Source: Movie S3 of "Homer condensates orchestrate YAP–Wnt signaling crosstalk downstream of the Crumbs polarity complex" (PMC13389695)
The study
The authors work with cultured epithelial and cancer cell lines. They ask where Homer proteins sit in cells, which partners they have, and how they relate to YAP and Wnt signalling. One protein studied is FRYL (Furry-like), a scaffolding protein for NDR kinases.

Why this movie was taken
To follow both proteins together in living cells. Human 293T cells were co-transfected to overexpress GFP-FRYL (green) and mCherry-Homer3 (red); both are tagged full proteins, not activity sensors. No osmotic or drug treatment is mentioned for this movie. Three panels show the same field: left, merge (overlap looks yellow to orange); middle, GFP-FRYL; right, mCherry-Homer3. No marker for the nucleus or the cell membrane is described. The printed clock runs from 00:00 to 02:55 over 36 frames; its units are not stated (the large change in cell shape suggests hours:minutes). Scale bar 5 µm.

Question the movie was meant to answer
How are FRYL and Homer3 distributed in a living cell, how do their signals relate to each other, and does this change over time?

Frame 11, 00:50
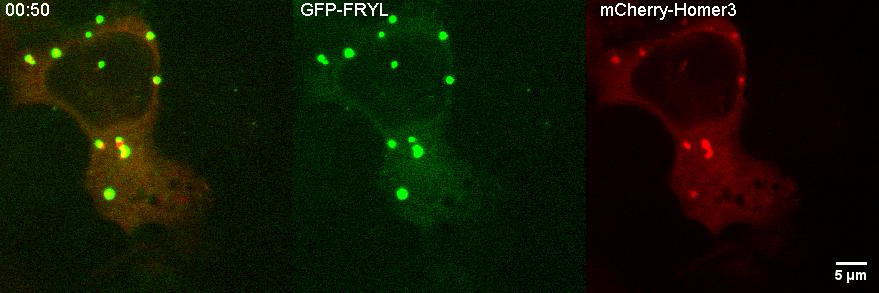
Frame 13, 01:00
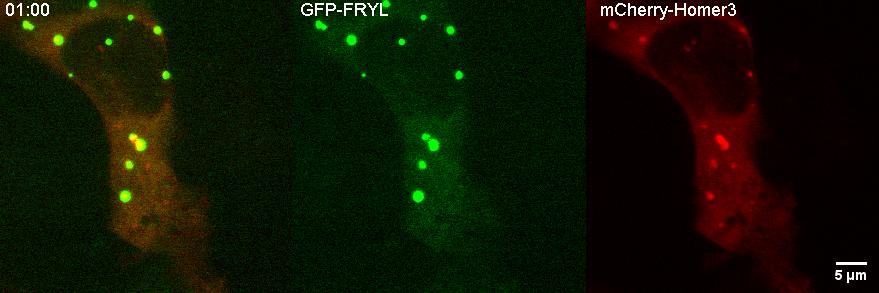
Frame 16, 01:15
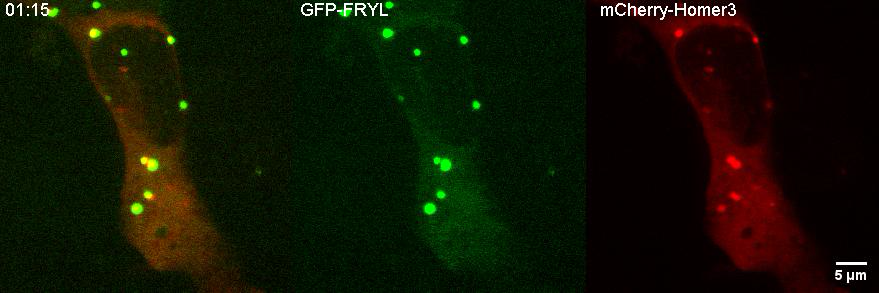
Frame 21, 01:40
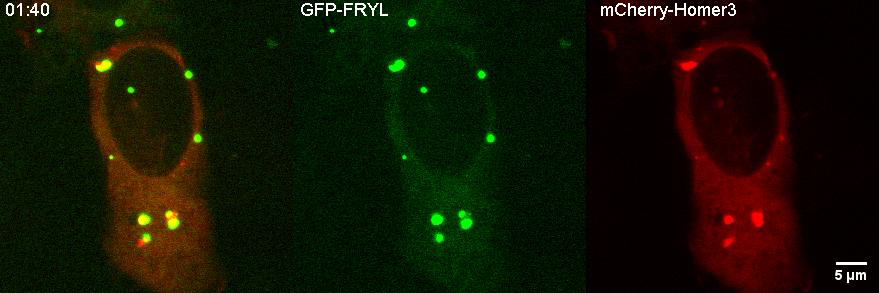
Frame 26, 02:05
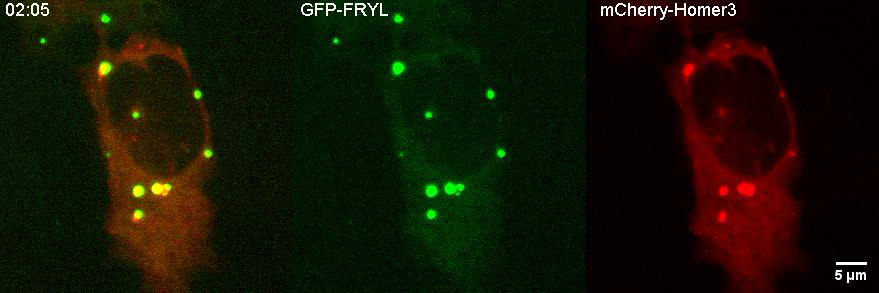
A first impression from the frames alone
Some FRYL contacts fuse whereas others repeatedly meet and part. Seen: neck bodies join at 00:35-00:50 and a rear pair joins at 01:30-01:40; both products stay single and become compact, although the rear one looks oval again at 02:10-02:20. The doublet and its neighbour touch at 02:30 and nearly touch at 02:45 but separate each time, and the bay-side pair also approaches and parts. Inference: fusion readiness may depend on composition, age, Homer3 coating or a bounding membrane. Both lasting fusions precede 01:45, which would fit hardening with time, but the number of events is too small to show it.

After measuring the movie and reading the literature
Some protein droplets merge; one pair stays stuck
In one living cell, two pairs of FRYL droplets merged soon after meeting, while one large droplet and its small satellite stayed attached for about two hours without becoming one round body; why that pair did not finish merging is untested.

What cannot be answered comes first. This is one cell, in 2D, with saturated bodies; no movie has FRYL without Homer binding. Whether Homer3, stiffness or a small gap keeps bodies apart is untested.

FRYL forms bright round bodies, and the first reader proposed that some fuse on contact while others meet and part. Both named fusions hold (2 of 2). In the neck, two bodies touch at 00:40 and are compact by 00:50; at the rear of the nucleus another pair joins by 01:35 and rounds over about 25 min, with a passing oval phase later. Product sizes fit pooled volume (predicted 134 and 132 px, observed 132-136 and 130-140), although the neck product is larger than predicted at three other thresholds.

The meet-and-part half is not shown. Of four pairs, none makes resolved FRYL contact: three stay beyond their summed radii with no light bridge. The fourth, at 02:30, is ambiguous in FRYL and joined by Homer3 for one or two frames.

A better case was overlooked. A satellite stays attached to the neck body from 00:40 to the end, about 135 min, and the two are still not one round body (aspect ratio 1.48-1.65 in frames 32-36). This is one pair. Two measures of its centre distance disagree: one has no trend, the other shortens, so slow merging is possible. A FRYL bridge exceeds the halos in only 1 of 12 frames, so true contact is not proved. Age alone is an unlikely cause, since a neighbouring pair merges at the same time and another 50 min later.

Homer3 lies over the doublet's junction: it exceeds the halo estimate in 21 of 23 frames after correcting a 1.2-pixel channel shift, and does not at the fusing junctions. But it is brighter there than at both body centres in only 3 of 23 frames, only one fusing frame precedes fusion, and Homer3-rich bodies also fuse. So Homer3 over the junction is seen; that it prevents merging is not.

Fig. 5B shows what matches frames 8-10, including the start of the neck fusion, without discussing it. The paper's low FRYL recovery (about 10%) sits uneasily with rounding in minutes. Surface proteins that oppose merging are known, notably MEG-3 on worm P granules; partly fused droplets from ageing are known in simulation. What is left as new is one pair in one cell. The deciding test is unsaturated 3D two-colour imaging of many contacts, with wild-type FRYL and its Homer-binding mutant.

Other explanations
1. Slow or arrested merging of a stiff pair. For: FRYL recovers only about 10% in FRAP; centroid distance and aspect ratio both fall. Against: peak distance shows no trend, and 2 other pairs rounded within 5-25 min. About 0.35.

2. Tethered but never in FRYL contact. For: no green bridge in 11 of 12 frames; compatible with a Homer3 tether or an offset in z. Against: 135 min of joint travel. About 0.3 for the doublet; about 0.85 for A-B, A-D and the bay pair.

3. Homer3 spacer. About 0.2 (counts in the best explanation).

4. Hardening with age as the only cause. Against: the doublet is unmerged at 00:40-00:50 beside a merging pair, and the rear pair merges at 01:30-01:40. Ages of individual bodies are unknown. About 0.1.

5. Bounding membrane. EM found none around Homer puncta; FRYL bodies were not examined. About 0.05.

6. Display or channel artefact. A real 1.2-px shift exists and was corrected; saturation and smoother red remain.

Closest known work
Nearest opened: PMC8758715 (commentary on Folkmann et al. 2021; original not opened). MEG-3 nanoclusters on PGL-3 condensates act as Pickering agents and prevent coarsening. Same: a second protein at the surface opposes merging. Differs: tested by removal and surface-tension measurement there; here one micron-scale association in one cell, untested. Left as new: only that one FRYL pair stayed unmerged with Homer3 over its junction.

PMC8924231 (opened): simulated competition of maturation and coalescence giving partly fused bodies; matches rival 1.
PMC8316449 (opened): simulated surfactant clients keep droplets separate; no cells, no Homer.
PMC10611757 (opened): Tau arrests Homer-containing PSD droplets in vitro; about mobility.
PMC13389695 (source, opened): same movie; no failed merging.
PMC11788481, PMC8238508: abstracts only.

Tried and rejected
- Two-disc fit of the doublet: unstable, not used.
- First crops misplaced by the sheet header, redone.
- Uncorrected red bridge values (excess in 8 of 12) replaced by offset-corrected ones (21 of 23).
- Claim of an unchanged doublet distance: withdrawn, because the two centre measures disagree.
- Claim that Homer3 is highest at the junction: withdrawn (3 of 23 frames).
- Stacking in z as the source of both fusions: disfavoured by volume pooling, more firmly for the rear pair than the neck pair.
- Homer3 amount per body does not separate fusing from non-fusing bodies.

